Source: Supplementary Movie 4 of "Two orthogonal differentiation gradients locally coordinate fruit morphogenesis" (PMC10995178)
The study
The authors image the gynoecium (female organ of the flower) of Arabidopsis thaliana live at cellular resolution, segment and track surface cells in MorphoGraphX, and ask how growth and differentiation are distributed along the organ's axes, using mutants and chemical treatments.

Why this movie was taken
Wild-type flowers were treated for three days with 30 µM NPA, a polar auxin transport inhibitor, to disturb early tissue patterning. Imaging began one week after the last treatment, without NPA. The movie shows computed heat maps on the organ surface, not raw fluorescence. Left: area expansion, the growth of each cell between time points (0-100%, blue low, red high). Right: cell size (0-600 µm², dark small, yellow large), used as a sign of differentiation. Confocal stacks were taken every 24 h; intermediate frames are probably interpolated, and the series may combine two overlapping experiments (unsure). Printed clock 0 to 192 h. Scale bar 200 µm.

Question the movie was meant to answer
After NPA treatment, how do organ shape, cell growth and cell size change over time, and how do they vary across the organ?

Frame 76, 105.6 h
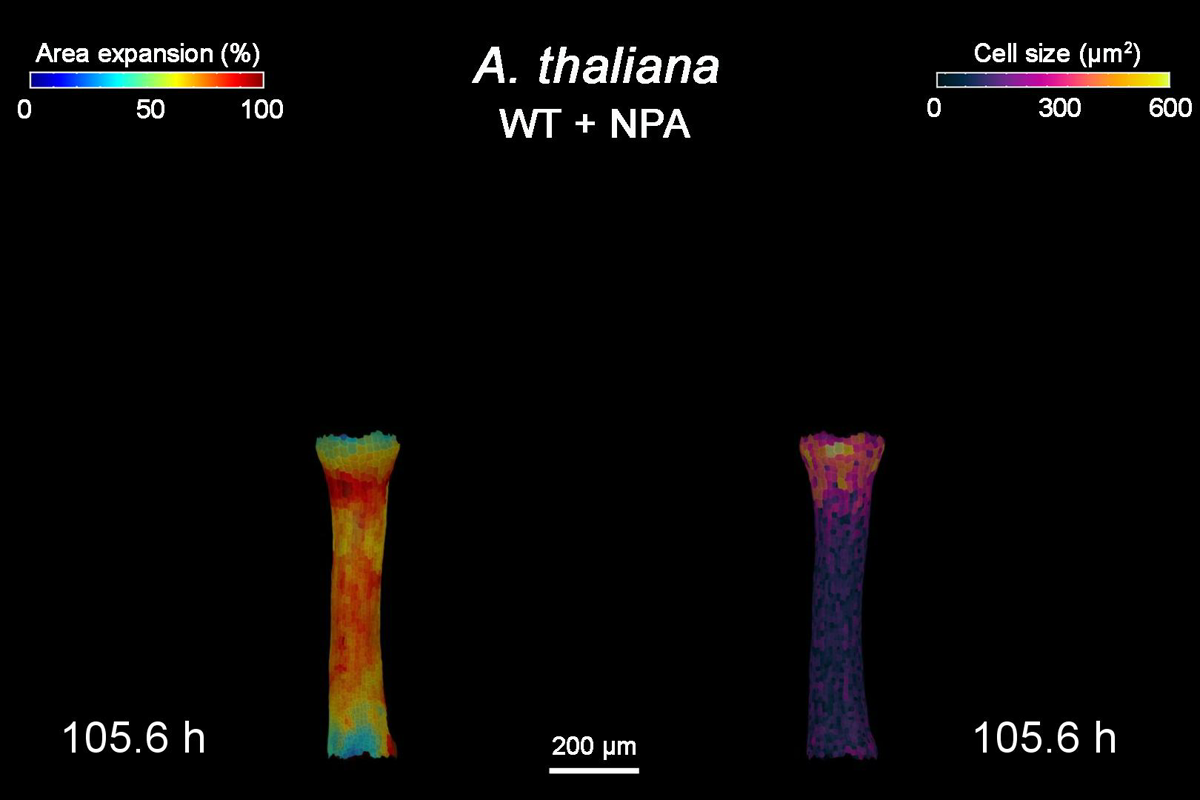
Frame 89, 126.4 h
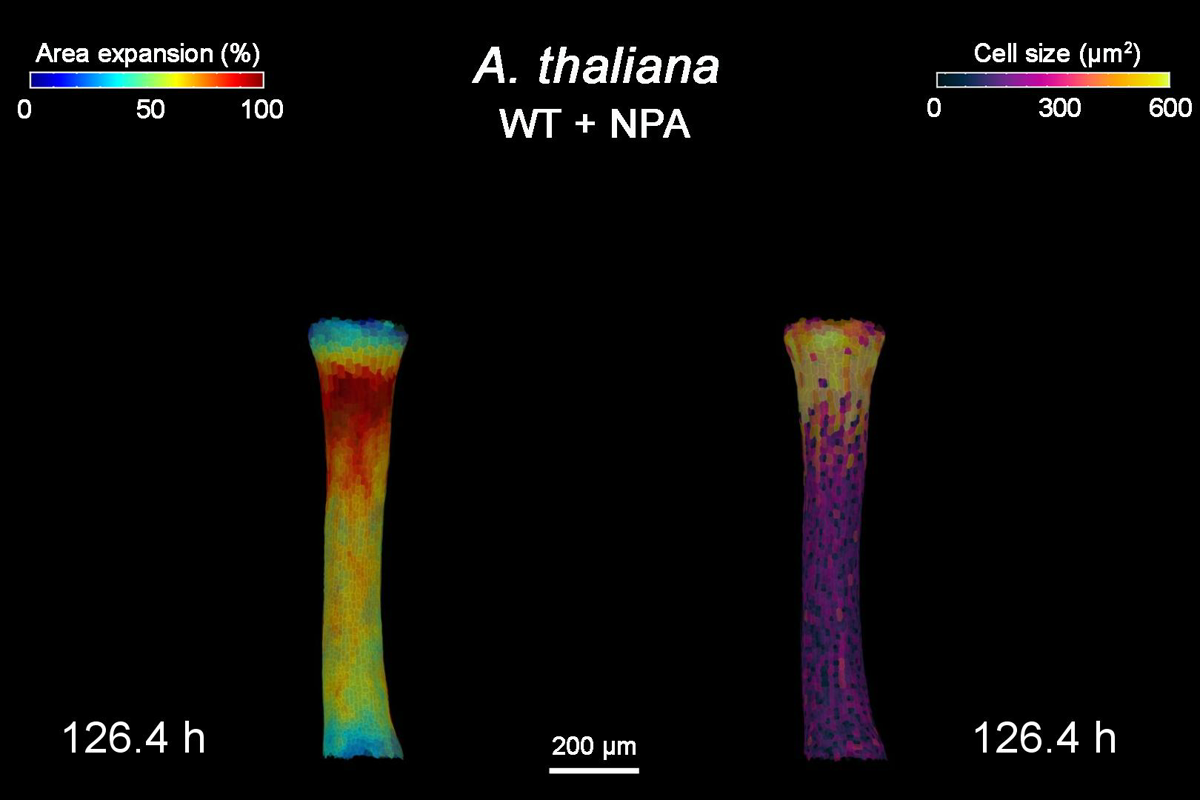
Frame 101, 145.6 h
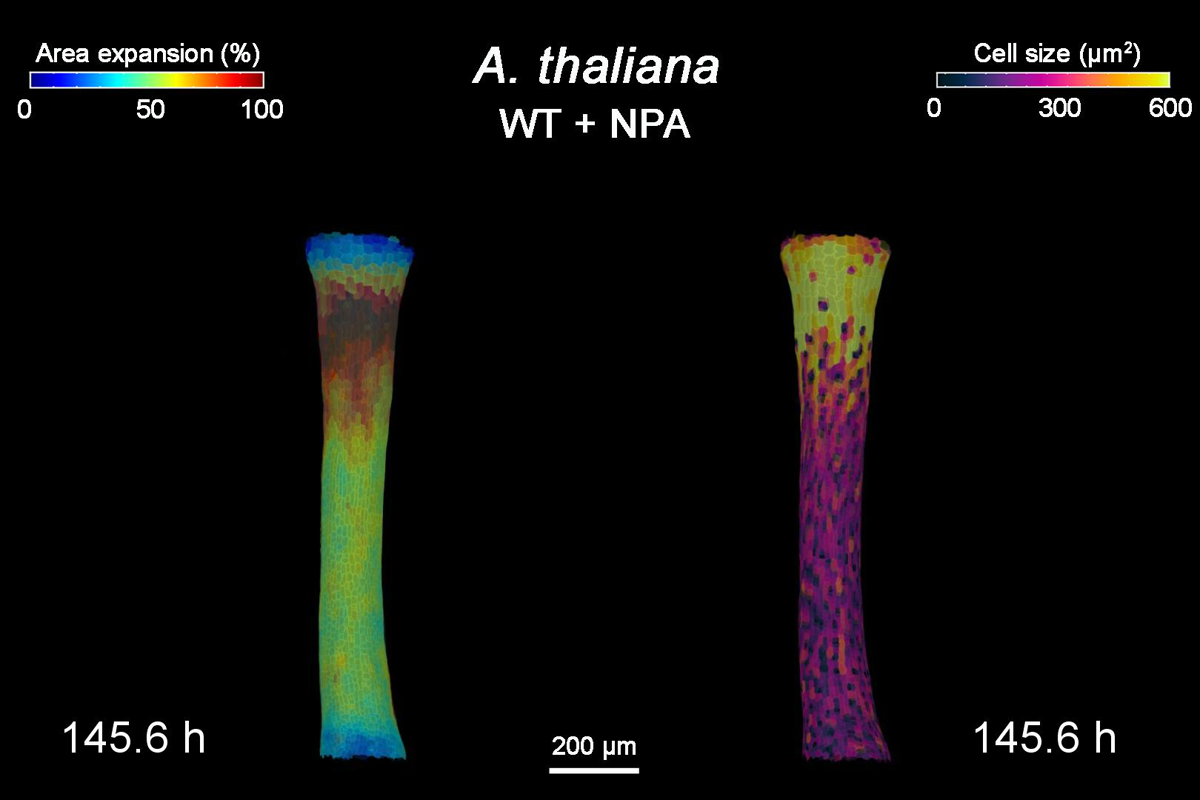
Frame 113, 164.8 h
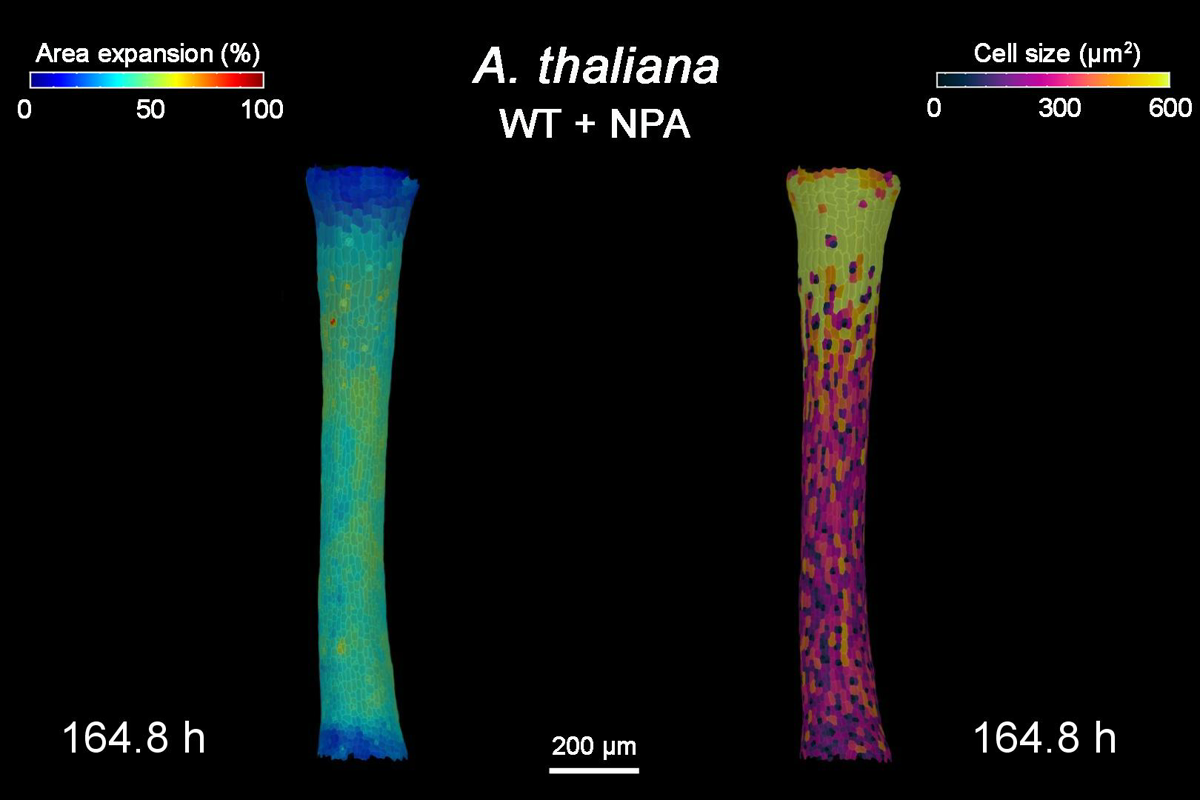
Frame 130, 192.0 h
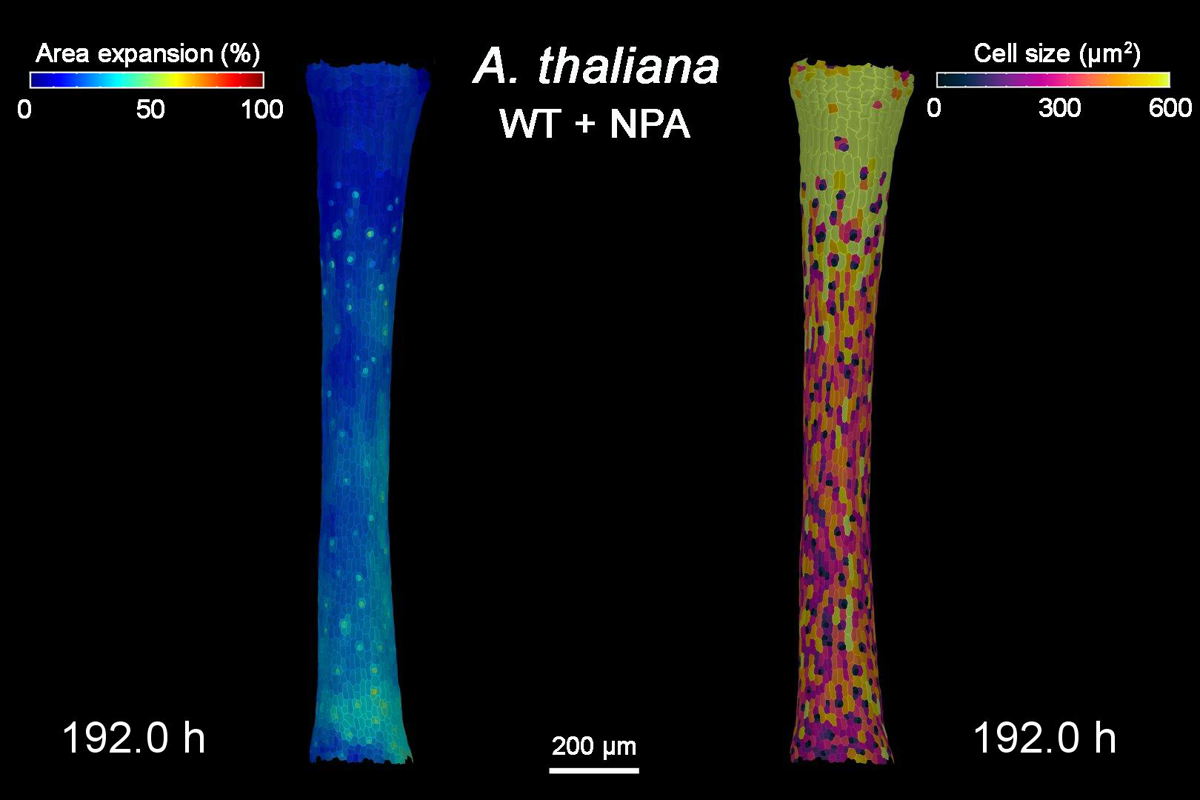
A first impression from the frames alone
Late growth of isolated small cells spreads down the organ as a second wave. Seen: in the growth map that is nearly pure at 165-168 h, isolated fast cells (mostly about 55-75%) lie almost only in the former subapical fast zone. In the 192 h map, isolated fast cells (about 35-50%) extend from that zone through the middle and into the lower body. The few small cells inside the large-celled tip are nearly arrested by then. During the blend (frame 122), old and new spots appear together and many do not coincide, so different cells seem to take their turn. Known: stomatal lineages divide late, and guard cells expand late. Inference: stomatal maturation may follow the pavement-cell enlargement front toward the base with a delay of about a day, so there would be two successive differentiation waves. The notes report the spots but not this progression. Lower background growth at 192 h also makes spots easier to see, which could mimic spreading.

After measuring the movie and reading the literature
Fast spots in the fruit are maturing stomata
In one inhibitor-treated Arabidopsis gynoecium, small cells that outgrow their neighbours rise from 5 to 27 in a day and appear along the whole organ; 25 of 28 such spots sit on stomata the source paper maps, and whose spread it already plots.

After a short block of auxin transport the Arabidopsis gynoecium grows as a valveless tube. Late in the movie, scattered small cells outgrow their surroundings. The first reader saw a second wave spreading toward the base, with different cells taking turns.

What fails comes first. A shift toward the base is not shown statistically: 1 of 5 strong spots lies below position 0.45 at 168 h and 14 of 28 at 192 h (p = 0.35). The upper zone gains spots too, and the middle stays sparse. Nor do cells take turns. After registration of the two organs, 4 of 5 early fast cells remain fast. The reader was partly right, however, that spots differ: 23 of 27 late fast cells were not strongly fast before. New cells join; early ones do not stop.

What holds is a real increase. The maps at 168 h and 192 h are end states and not blends. Peaks above 8 percentage points over the local surroundings rise from 5 to 27-28, with 0 and 1 negative peaks. Lower background growth is not the whole reason. If the late lower-body spots are added to the earlier map, 22 are detected at full strength and 8 at half strength, whereas 1 was observed. A low relative threshold is noisy and supports nothing.

The late spots are very likely stomata. On the 192 h map, 25 of 28 lie within 6 px of a stoma drawn in Figure 4e, against 11% of random pixels; mirrored and jittered stomata fit poorly. The 9 DAI drawing matches weakly (4 of 7 peaks; 44% of stomata against 31% mirrored), so identity at that time is inferred. The topmost drawn stomata show no excess at 10 DAI.

The paper already plots the spread: 3, 32 and 125 stomata at 8, 9 and 10 DAI, first near the top, with basipetal differentiation in the text. Figure 4a and Supplementary Fig. 5b display the spots; Supplementary Fig. 6 does not bear on them. Faster initial growth of stomata than of neighbours is known in sepals (PMC5769632). By eye, similar late spots occur in untreated wild type, but my detector failed there.

What is left is narrow: the growth excess of single stomata by position, and its persistence in 4 of 5 cells, in one organ. The cause, any role of NPA, and a fixed delay behind pavement-cell enlargement are untested.

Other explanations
1. Visibility only (lower background exposes old spots): about 5% as the whole cause. For: background fell from about 42% to 15-31%, and relative measures at a low threshold are noisy. Against: absolute excess rose from 5 to 27-28 peaks, and injected spots would have been seen at 168 h (22 or 8 against 1).
2. Cross-fade artefact for the non-coincident spots at frame 122: partly, about 60%. 4 of 5 early spots are the same cells later, but 23 of 27 late spots are new, so some real non-coincidence exists. The end maps are not blends.
3. Area or segmentation error on small cells: about 3%. Negative peaks are nearly absent (0 and 1) and spots match drawn stomata (25 of 28).
4. An independent second wave lagging the pavement front by about a day: about 10%. Positional shift p = 0.35, a sparse middle, two usable maps, and saturation in the preceding map prevent a lag measurement.

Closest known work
PMC10995178 (source, opened): nearest; same organ, same stomata and the same spread by position. Not stated in what I read: growth of single stomata relative to neighbours.
PMC5769632 (opened in passages): states that stomata initially grow faster than their immediate neighbours, in sepals. Differs: no position along the organ in those passages.
PMC10593234 (opened in passages): timing of stomatal lineage in gynoecium valves and ag-10; no growth maps or NPA in those passages.
PMC10680605 was only a search hit. A remembered 2022 paper on cell-type-specific growth was not found and is untested.
Left as new: only the per-stoma growth excess by position in this organ, and its persistence in 4 of 5 early cells.

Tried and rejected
First small-cell measurement found almost no excess because the panels were offset by 1-3 px; corrected with wall correlation and visible cell pairs. Whole-component means gave small excesses (1 of 112 cells above 8 in both maps, 7 only at 192 h) because dark components merge neighbouring cells; the same trend, but weaker than local peaks. Watershed segmentation failed on small cells. Warped 192 h values near the tip are contaminated by overlay text, so the tip was excluded in a check. The wild-type peak count failed. Not possible here: marker-based identity, a second NPA organ, and spot detection in the saturated 8 DAI zone.

